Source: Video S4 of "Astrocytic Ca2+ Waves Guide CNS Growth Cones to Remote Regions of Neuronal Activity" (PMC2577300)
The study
The authors grow dissociated hippocampal cells from newborn rats, neurons together with a confluent layer of astrocytes, on silicon wafers. They stimulate small groups of neurons with light and a voltage pulse, and ask how axonal growth cones respond to activity at a distance and whether astrocytes take part.

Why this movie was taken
It is a drug control. Carbenoxolone (50 µM) blocks gap junctions, which link neighbouring astrocytes. This culture was first filmed in the drug (Video S3); here it is filmed about 10 minutes after the drug was washed out. The activity is spontaneous. Cells are loaded with the calcium dye fluo-4 AM (greyscale, brighter when calcium rises); the dye does not by itself tell neurons from astrocytes. Single panel, covering about 3 min, played at 30 fps. The methods give 7 frames per second for calcium imaging, but many frames in the file are repeats, so the exact interval is unsure. No clock or scale bar; magnification not stated for this movie.

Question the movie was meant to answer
What spontaneous calcium activity does the culture show after washout, where, and does it stay local or spread?

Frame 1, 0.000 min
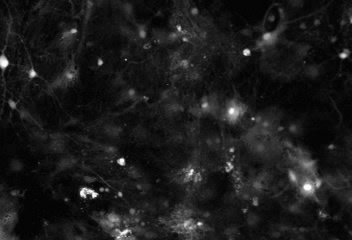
This mixed hippocampal culture joins two signalling networks. Neurons fire action potentials that open voltage-gated calcium channels, so their calcium rises within a fraction of a second and often together across synapses. Astrocytes form the confluent sheet beneath, and their calcium comes mainly from internal stores through IP3 receptors, rising and falling over seconds. In other astrocyte cultures, such waves spread as IP3 crosses connexin gap junctions and as released ATP acts on neighbouring cells. Carbenoxolone blocks the junctions, but also hemichannels, and it can damp neuronal firing. Recovery about 10 minutes after washout would therefore fit restored coupling without proving it.

Small, compact cell bodies with long, thin processes, clearest at the left edge, are probably neurons. The broad, faint, blurry-edged patches between them are probably astrocytes, and the intensely bright granular clumps may be dying cells or debris holding dye. Toward the lower right, a very bright rounded cell sits against a diffusely bright, irregular territory that could be an astrocyte with raised calcium. One frame cannot separate high calcium from heavy dye loading or thickness, so this is only a baseline: most of the sheet is dim, and no wave can yet be identified.

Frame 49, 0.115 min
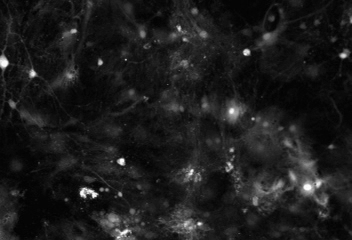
Calcium is now spreading slowly through what are probably astrocytes in and beside the bright lower-right territory. Three of its parts start rising almost together, by about 0.02 min: a curved process below the brightest cell, a small body beside that cell, and a patch at the territory's upper end. Fine, branching structures toward the field's centre follow from about 0.05 min and are strong by 0.115 min. This rise over several seconds, filling irregular arbors, fits store release through IP3 receptors better than a neuronal burst, and supports the earlier guess that this territory had raised calcium. Junctional IP3 and released ATP could both carry it; the near-simultaneous start at separated edges suggests a wave already running outward before filming began.

Activity also arises elsewhere: a broad patch beside the lowest left-edge neuron, a narrow patch at lower left, and a compact cell near the top centre, the last two only after about 0.05 min. The distance between these sites suggests separate initiations. Meanwhile the cell beneath the dark oval at upper right, its faint surrounding territory, and two rounded cells right of centre dim, probably recovering from earlier rises. The left-edge neurons stay nearly steady, with no network-wide burst visible.

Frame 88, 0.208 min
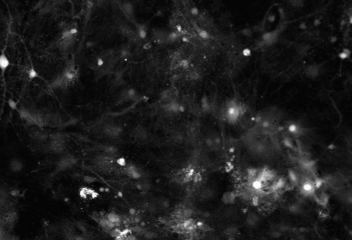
The calcium wave is moving on from the first territory toward the field's centre, now cell by cell. The branching structures that lit up earlier are followed by a rounded cell body among them, which starts rising at 0.129 min and is saturated by about 0.162 min. An irregular arbor above it then fills by 0.208 min, as a faint rounded cell farther from the source begins to brighten. Processes leading and the cell body following within seconds fits regenerative store release in a probable astrocyte; an overlying neuron excited by it cannot be excluded.

A second compact cell, at the territory's upper end, rises gradually from about 0.162 min, so spread is patchy rather than an even ring. Behind the front, the curved process dims, probably as pumps clear calcium. The cell beneath the dark oval keeps recovering, while a separate patch brightens at lower left, beside a steadily bright cell. The left-edge neurons remain steady, so activity is still regional.

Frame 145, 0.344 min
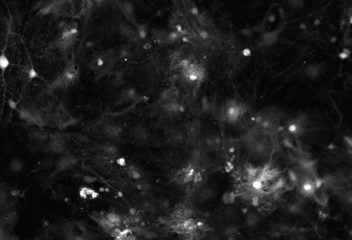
Calcium is now creeping out of the lit arbor along a single process toward the broad, dim cell above it. The front is near the process's base at about 0.23 min and has run along most of its length by about 0.27 min. An action potential would cross such a process in milliseconds, so a climb over seconds favours regenerative store release, probably in an astrocyte. The dim cell beyond has not clearly risen, so this branch of the wave has not visibly recruited it.

A new site lights up nearer the top centre. A diffuse patch on one flank rises at about 0.23-0.25 min, its compact body starts at about 0.27 min and is very bright by 0.320 min, and a process pointing down from it follows. That flank-then-body order, with dim tissue around it, suggests a separate initiation, although released ATP could have jumped the gap. Patches at the upper left and right edge also brighten. The lower-left activity reaches a compact cell that peaks at about 0.25 min and then recovers, as does the earlier top-centre cell. The left-edge neurons remain steady, so activity is still asynchronous and multifocal.

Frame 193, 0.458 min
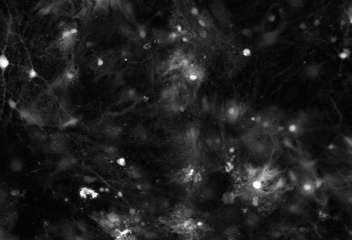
The top-centre focus has become an intercellular calcium wave, spreading into the tissue that adjoins it. The near part of a lacy, irregular area beside the bright compact body and a broad patch below it rise together at about 0.36 min. The far part of the lacy area follows by 0.39 min and tissue farther down by 0.40 min. This outward recruitment over seconds fits coupled astrocytes, each regenerating the signal through store release; the adjoining patches allow IP3 through gap junctions.

An elongated territory further toward the field's centre behaves differently. Its end farthest from the focus leads at about 0.37 min, the part nearer the focus follows at about 0.43 min, and the tissue between stays dim. Calcium there is running toward the focus, so this looks like a second start, perhaps triggered by ATP, rather than the same front arriving.

Calcium also rises in a flattened, probably astrocytic patch beside the left-edge neurons, in tissue at the upper edge, and more widely around the upper-left patch. Meanwhile, the rightmost bright cell of the first territory and its surroundings dim, probably as pumps clear calcium, though its large arbor stays high. The left-edge neuronal somata barely change, so the nearby rise does not visibly excite them.

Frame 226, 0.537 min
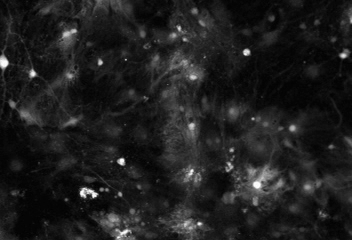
The calcium wave in the elongated central territory keeps climbing toward the top-centre focus and closes the gap below it, linking both into one active column. Fibrous processes brighten first, at about 0.45-0.47 min. The compact cell body above them follows at about 0.48 min, and a broad, feathery sheet beside it fills until about 0.525 min. The front then enters the dim gap at about 0.51-0.525 min. This steady climb through fibres, soma and gap fits regenerative store release in a probable astrocyte, though a cell lying on the sheet could be the compact body. The gap lights as the next step of this climb, so simple cell-to-cell passage can explain it; what remains unclear is how the lower territory was started.

Beside the top-centre focus, a curved process and then a small patch farther out also rise, so that wave is spreading sideways too. From about 0.50 min a faint patch lights on the central side of the first territory.

The rounded cell between this column and the first territory dims, as does that territory's rightmost bright cell, probably through calcium clearance. The left-edge neurons stay steady while the nearby flattened patch extends its rise.

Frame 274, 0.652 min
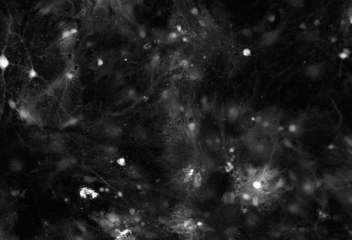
The top-centre focus is now shutting down while calcium moves on at the lower ends of the active regions. Its very bright compact body fades to near background by 0.652 min, along with its curved process and adjoining lacy area. The central territory dims more slowly, sheet before soma. This decay over seconds fits SERCA and membrane pumps clearing calcium, and argues against fixed heavy dye loading in that body.

At the foot of the central territory, a ring-like cell beside the granular clump brightens from about 0.54 min, and a faint fibrous patch beyond it, toward the lower left, follows by about 0.65 min. The wave therefore continues downward and then turns.

The first territory is invaded again from its central side. The faint patch there extends inward by 0.56 min, a small compact cell beneath the bright soma rises at about 0.58 min, and nearby arms of the fading arbor brighten again by about 0.63 min. That sequence fits a second front passing through probable astrocytes rather than one cell with a late threshold.

Among the left-edge neurons, the flattened patch spreads on: its part beside the lowest neuron rises strongly between about 0.5 and 0.65 min and a band extends upward from it. The neuronal somata remain steady.

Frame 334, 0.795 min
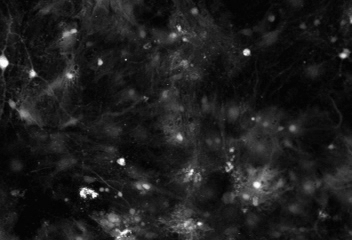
Calcium activity passes to a neighbouring cell in the central territory as the first responder recovers. The compact body that led there fades to near background by 0.795 min. A second body just below and beside it appears at about 0.699 min and is bright by 0.747 min, and a small lacy patch above it rises with it while the rest of the sheet dims. That suggests the feathery sheet belongs to more than one cell. A delay of many seconds fits slow IP3 or ATP build-up in a probable astrocyte, though an overlying neuron remains possible.

The ring-like cell beside the granular clump dims, but its wave carries on sideways. The faint fibrous patch beyond it extends away from the clump, and a pair of small cells at its far end lights in turn, the nearer at about 0.74 min and the farther at about 0.77 min. A faint lit path thus joins the central territory to this pair, so handoff between probable astrocytes is more likely than a new focus.

The first territory's arbor dims; its soma seems steadier, but it was near the display's ceiling. Beside the left-edge neurons, the band from the flattened patch reaches a spiky cell, which brightens steadily from about 0.63 min. The neuronal somata stay nearly steady.

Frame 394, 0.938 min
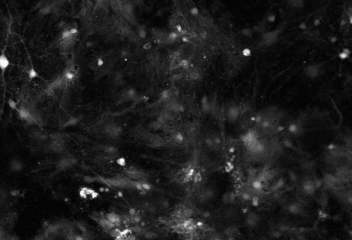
The broad, dim cell above the first territory, which the earlier climbing process had not visibly recruited, now raises its calcium. The rise starts on its flank facing the field's centre at about 0.82 min and has moved inward toward the compact body by 0.938 min, leaving the far side dim. This edge-to-centre spread over several seconds fits regenerative store release in a probable astrocyte. The long delay after that process lit up, and a start on one flank, favour slow ATP or IP3 build-up or a local initiation over direct handoff.

The first territory's soma and arbor meanwhile fade, so the soma's brightness was largely calcium rather than fixed dye. The central territory's second body also dims, while fibrous tissue beside and below it roughly doubles in brightness from about 0.82 min.

At lower left, the travelling wave passes the small pair into an elongated fibrous territory, which lights at its near end at about 0.80 min and its far end at about 0.87 min as the pair begins to dim. The spiky cell beside the left-edge neurons peaks at about 0.87 min. The neuronal somata stay steady, so recruitment remains local.

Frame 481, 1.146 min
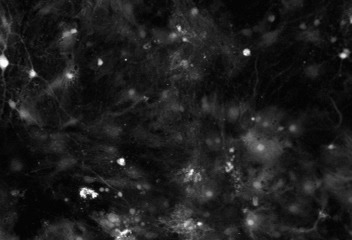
The calcium rise crosses the broad cell above the first territory. From the flank that lit first it reaches a compact body by about 0.97 min, then a wide surround beyond it by about 1.05 min. Flank, soma, then far side over about ten seconds fits regenerative store release in a probable astrocyte, although the compact body could be a cell lying on it.

Two separated cells also begin to rise: one below the central granular clump from about 0.97 min, bright by 1.076 min, and one below the first territory from about 1.00 min, bright by 1.041 min. The first lies beyond the ring-like cell that fired much earlier, so it could be a late offshoot of that wave or a new focus; diffusible ATP could explain the delay. A branched process at lower right brightens along its curve too, near its fork at about 0.97 min and farther along by 1.08 min.

The central second body and lower-left fibrous territory recover. Tissue beside the uppermost left-edge neuron brightens sharply at about 1.08 min, roughly tripling, but that neuron's soma stays steady, as far as its near-saturated signal can show.

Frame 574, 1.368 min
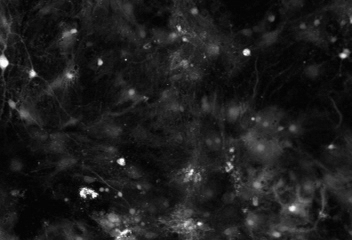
Calcium now runs along the lower right from a small body to a new cell. The small body, near the far end of the branched process, rises from about 1.16 min. A short path leading up from it lights at about 1.21 min, and the new cell's soma follows at about 1.255 min and is very bright by 1.294 min. Its arms come next: one toward the first territory at about 1.28-1.31 min, others on the opposite side at about 1.33-1.35 min. The process's upward limb brightens separately, from about 1.20 min. The lit path and second-long steps fit a regenerative wave between probable astrocytes, carried by junctional IP3 or ATP. Here the soma leads the arms beyond it, so the earlier fibres-then-soma order reflects which side a front arrives from rather than a general rule. A neuron firing a prolonged burst cannot be excluded.

The broad cell above the first territory recovers, as do the cells below it and below the central clump, consistent with calcium clearance. A patch at the upper right corner rises at about 1.19 min and one near the top centre at about 1.32 min, with dim tissue between them and this wave, suggesting independent initiation. The left-edge neurons remain steady.

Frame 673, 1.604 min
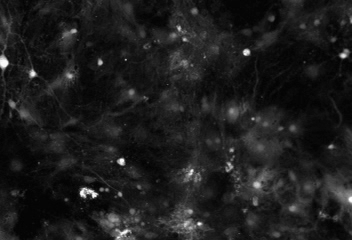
The lower-right wave now reaches both neighbouring sides as its source cell recovers. That cell's soma fades from about 1.37 min, and its arms and the branched process dim later. On one side, the first territory's soma, whose calcium had been falling until about 1.2 min, climbs from about 1.40 min and is bright by 1.525 min, in step with part of its arbor. The source cell's arm had already lit toward it, so reactivation through junctional IP3 or ATP is plausible. This second rise is smaller than the first, as expected if stores had only partly refilled or some IP3 receptors were still inactivated.

On the other side, tissue near the right edge lights at about 1.45 min. A very bright cell at the edge follows at about 1.56 min, and its territory fills inward and upward by 1.604 min. It may continue the wave, though a trigger outside the field is possible.

Above the broad cell, a rounded probable astrocyte that was bright when filming began rises again over about 1.38-1.48 min. A compact cell beside the lower-centre debris more than doubles by 1.46 min and then fades, and the lacy top-centre area lights again. The left-edge neurons remain steady, so spread is still regional.

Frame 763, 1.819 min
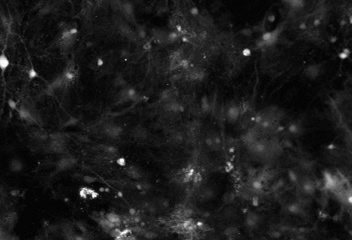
The right-edge cell's calcium wave fills its territory and largely stalls at the inner border. The signal reaches the end farthest from the compact body and is strongest there by about 1.675-1.711 min, stays high for several seconds, then begins to ease by 1.819 min. The neighbouring lower-right source cell and the first territory's soma keep fading; only fibrous tissue in that territory's upper part rises slightly. Recently used stores or inactivated IP3 receptors could explain this, as could weak coupling. Tissue higher along the right edge brightens from about 1.67 min, so the wave may also be running upward.

At upper right, a patch at the top edge and one side of the cell beneath the dark oval rise at about 1.60 min. That cell's compact body follows at about 1.68-1.71 min and peaks by 1.80 min, and its broad, dim territory begins to fill. It was recovering at the start, so it is rising again after more than a minute, as expected once stores refill.

Near the top centre, a thin process lights at about 1.64 min and calcium runs along it toward a compact cell by about 1.76 min. Movement over seconds favours store release over action potentials. The left-edge neurons remain steady.

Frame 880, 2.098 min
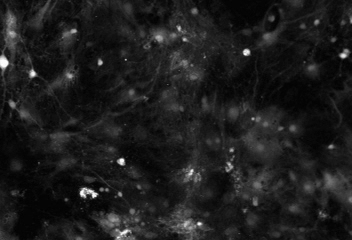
The calcium front that ran along the thin top-centre process now enters its compact cell, which starts rising at about 1.85 min and is bright by about 1.92 min. Strands on its other sides light next, lower ones by about 2.01 min, and the front nears their far ends by 2.098 min. Process, soma, then strands over several seconds fits a store-release wave in probable astrocytes rather than action potentials. The cell of the first top-centre focus also fires again, from about 1.87 min, to a lower peak.

Below the left-edge neurons, a small focus starts at about 1.88 min, while the fibres toward the top centre are still dim. It widens toward those neurons and also sends calcium up the line of fibres, so two fronts approach each other.

At upper right, the cell beneath the dark oval passes its peak while its fine processes stay lit. A faint front crosses the broad territory beside it, reaches the far side at about 1.91 min, and the rounded cell beyond rises from about 2.08 min. Contiguous spread therefore explains that cell best.

A territory above the uppermost left-edge neuron fills from about 1.97 min and extends down past its soma by about 2.08 min; that soma stays steady, near saturation.

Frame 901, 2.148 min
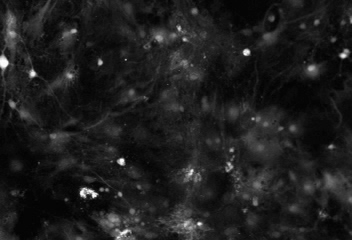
The rounded cell at upper right is now in the steep part of its calcium rise. Over about 3 seconds its compact body nearly doubles, and a soft halo around it brightens too, strongest next to the body. That climb over seconds fits regenerative store release in a probable astrocyte, although sustained neuronal firing can look similar with this dye. It continues the faint front that crossed the territory of the cell beneath the dark oval, which keeps dimming. The bright cells nearby and the broad territory below stay steady, so the rise has not yet spread further.

Below the left-edge neurons, the small focus reaches a compact body on its far side, clear by 2.148 min, while the line of fibres running up from it stays lit. The top-centre strands end in a bright bead on the other side of a short gap, so the two fronts nearly meet without clearly joining.

The territory around the uppermost left-edge neuron keeps extending, and a faint patch between the lower-left debris and the central clump begins to rise at about 2.14 min. The left-edge neuronal somata remain steady despite this activity around them.

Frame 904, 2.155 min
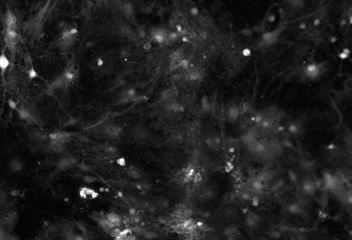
The culture barely changes its calcium state over this interval of about 0.4 s. The whole field, cell debris included, brightens at once by roughly a tenth, which must come from illumination or image scaling rather than calcium. Measured against that, the rounded cell at upper right holds the level it had just reached, and the broad territory below it is not recruited. Only two places gain slightly more than their surroundings: the halo of the rounded cell, and the faint patch between the lower-left debris and the central clump. Both continue rises already under way.

The near-stillness is informative. Recruitment so far took seconds per cell, as expected for store release and IP3 or ATP signalling, so a fraction of a second should show little advance. A synchronous neuronal burst could have raised many somata together within this time, but it would not raise debris and dim background in proportion, so this step is no such burst. The left-edge neurons, the fibres of the top-centre wave and the small body below those neurons do not rise beyond the common step.

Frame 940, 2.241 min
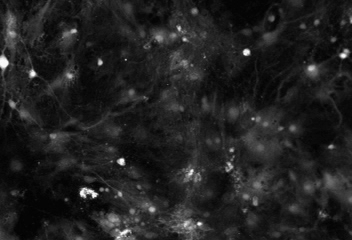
Calcium now spreads from the rounded upper-right cell into the fibrous tissue around it, while its soma and halo stay bright. Strands below the cell strengthen from about 2.18 min, and by about 2.21 min a line toward the bright pair at the right edge and the tissue around the curved process below that pair have also lit. Soma first, then fibres over seconds, fits a store-release wave in probable astrocytes, although the strands may belong to several cells.

A separate wave runs between the lower-left debris and the central granular clump. The diffuse patch that began earlier strengthens, and the rise reaches a compact body at its far end at about 2.19 min, which is very bright by 2.212 min. That soma rises within a second or two, fast for this culture, so a neuronal burst is possible, but a patch that leads by a couple of seconds and stays lit suggests an astrocyte. No lit path reaches the patch, favouring a local start.

In the first territory, the small compact cell that lit with the earlier second front is active again, more than a minute and a half later and to a lower level. The left-edge neurons remain steady.

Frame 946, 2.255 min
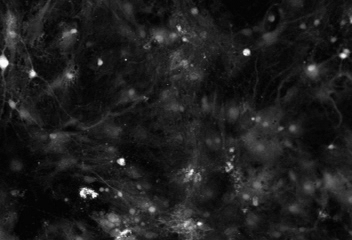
The culture does not measurably change its calcium state over these 0.8 s or so. The field-wide extra brightness that began at 2.155 min now ends, dimming every structure together, debris included, so the fall is not calcium leaving cells. Allowing for it, the rounded cell at upper right keeps its bright soma and soft halo, and the fibrous tissue around the curved process stays lit without reaching new cells. The broad territory below and its row of small cell bodies hold their level, so the wave has not visibly recruited them.

The cell that fired near the lower-left debris also holds its level, together with the patch that led it. A brief neuronal burst would already be expected to decay, so the plateau favours a slower, probably astrocytic rise. The persistence of the upper-right rise likewise fits store release, balanced for now by pumping. The left-edge neurons' somata do not change beyond the common dimming, so there is still no synchronous burst.

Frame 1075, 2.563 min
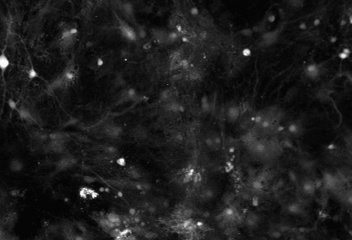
The culture is clearing calcium from the last round of cells while two new, widely separated sites light up. The compact top-centre cell and the small body below the left-edge neurons fade over about 10 seconds, as does the territory above the uppermost left-edge neuron. The rounded upper-right cell eases more slowly. The broad territory below it is not recruited, so that spread has probably ended.

Beside the fading top-centre cell, an elongated territory lights up: a faint streak at its upper end by about 2.41-2.43 min, then its body, bright by 2.563 min. This order fits store release in a probable astrocyte, perhaps after delayed ATP or IP3. At lower centre, a compact cell and its halo brighten from about 2.51 min, the edge facing the first territory's small compact cell leading slightly. That small cell had just passed its own peak, so it may have recruited this neighbour.

The cell near the lower-left debris stays bright until about 2.305 min before fading, which weakens the brief neuronal burst reading. As it fades, the adjoining fibrous territory rises again at about 2.38 min, weakly and more than a minute and a half after its first response. The left-edge neurons remain steady.

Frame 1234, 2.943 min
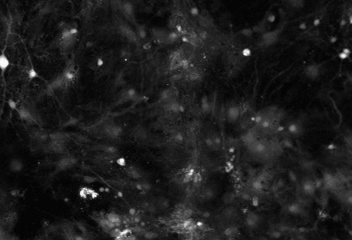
The culture is clearing calcium from its last bright cells, and no new wave of comparable size takes over. The elongated top-centre territory passes its peak at about 2.6 min and fades into the background by 2.878 min. Calcium moves into faint strands below it from about 2.65 min, a last weak spread along fine processes. The compact cell at lower centre peaks near 2.59 min, briefly brightens tissue on its far side, and has largely faded by 2.878 min. The rounded upper-right cell and the tissue around the curved process also recover. These declines over 10-20 seconds fit SERCA and membrane pumps in probable astrocytes.

Signalling has not stopped, however. The central territory's second body and its surround rise again, slowly, to a peak near 2.83 min, about two minutes after their first response and only about a third as strongly. A cell near the top centre also rises, from about 2.66 min. Weaker repeats fit partly refilled stores.

Over nearly three minutes, activity began at many sites and often spread regionally, but never synchronized the field. That fits working astrocyte signalling after washout, but only comparison with the drug recording could implicate gap junctions. The left-edge neurons remain steady, although the brightest soma is near saturation and could hide small rises.

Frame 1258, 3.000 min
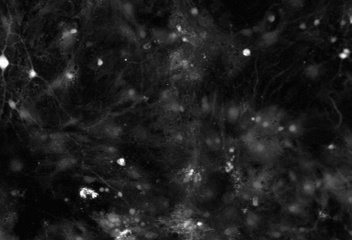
The culture stays almost quiet over these last 3.4 seconds or so: the last bright cells have recovered and no territory recruits a neighbour. Earlier rises covered part of a cell within 3 seconds, so an active wave front should have moved noticeably in this time. Its absence suggests that the last round of activity has ended, probably with pumps holding calcium near baseline while stores refill.

One exception appears at the very end. A small spot at the left edge, above the uppermost neuron, begins to brighten at about 2.97 min and rises by roughly half by 3.000 min. Tissue there also rose at about 1.08 min, so this may be the same site firing again after nearly two minutes; the recording stops before any spread could show.

The left-edge neurons keep steady somata and processes, and so do the patch beside the lowest neuron and the spiky cell next to the middle one. This lull is too short to mean that signalling has stopped, since cells here fired again only after more than a minute. Steady brightness in the remaining cells probably reflects dye loading or thickness more than ongoing signalling.

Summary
This culture combines neurons with an astrocyte sheet whose calcium can rise over seconds through IP3-driven store release and spread through gap junctions or released ATP. Fluo-4 shows the calcium, not the cell type or the route.

Probable astrocytes were active from the start. A wave crossed the lower-right territory cell by cell (0.02-0.3 min). A top-centre focus recruited its neighbours from 0.23 min, while a second start in the central territory climbed to meet it (0.37-0.525 min). That wave then ran downward and turned, cell to cell, into the lower left (0.54-0.87 min), and a second front re-entered the first territory (0.50-0.65 min). Later rises crossed the broad cell above it (0.82-1.1 min) and spread through the lower right to both sides (1.16-1.6 min). The right-edge wave largely stalled beside recently active tissue (1.8 min). From 1.6 to 2.24 min fronts ran along top-centre fibres, below the left-edge neurons, and from the cell beneath the dark oval to a rounded neighbour. Activity then declined to a near-quiet field by 2.94-3.00 min. The left-edge neuronal somata stayed nearly steady. The only field-wide step (2.155-2.25 min) also brightened debris, so it was not a burst.

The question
Largely answered. After washout, the culture shows frequent spontaneous calcium rises at many sites. Some stay nearly within one cell, as at lower centre (2.51-2.88 min). Others cross several cells over seconds, as from the central territory to the lower left. Spread is regional; the field never synchronizes. Slow timing and broad, fibrous territories point to astrocytes, but no marker confirms this. In the drug recording, Video S3, separate cells still fire but rises mostly stay small: over two minutes, about 6% of that field rose by more than 30% within 5 s, against about 42% here. That fits junctional spread returning, but S3 shows a different field with a higher, drifting background, and there is one recording of each. In mechanically evoked astrocyte waves, carbenoxolone abolished spread while sparing the stimulated cell's rise, and a connexin 43 hemichannel blocker did not affect it (PMC5640625); carbenoxolone also blocks pannexin 1 channels (PMC4019879).

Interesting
1. Sites fire again after roughly one to two minutes, often more weakly. The first territory's soma (0.14, then 1.45 min), its small cell (0.58, 2.18), the first top-centre cell (0.31, 1.9) and the central second body (0.74, 2.66) all repeat with lower peaks. Partial store refilling or IP3-receptor recovery could set a refractory period. Sure of the repeats, unsure of the cause. Test: paired IP3 uncaging at varied intervals with store-calcium imaging.

2. The central territory starts at its far end while the tissue between it and the top-centre focus is dim (0.37 min), then climbs toward that focus. ATP, a hidden process or an independent start could explain this. Low confidence in any one. Test: apyrase or P2 blockers, compared with selective connexin knockdown, plus an ATP sensor.

3. The left-edge somata stay steady while calcium moves through tissue around them (0.02-0.87 and 1.97-2.15 min), though a spiky cell there rises. Glial waves may not excite these neurons strongly. Fairly sure for large changes; near-saturation could hide small ones. Test: patch-clamp recording during astrocyte waves, with cell-type-specific calcium indicators.

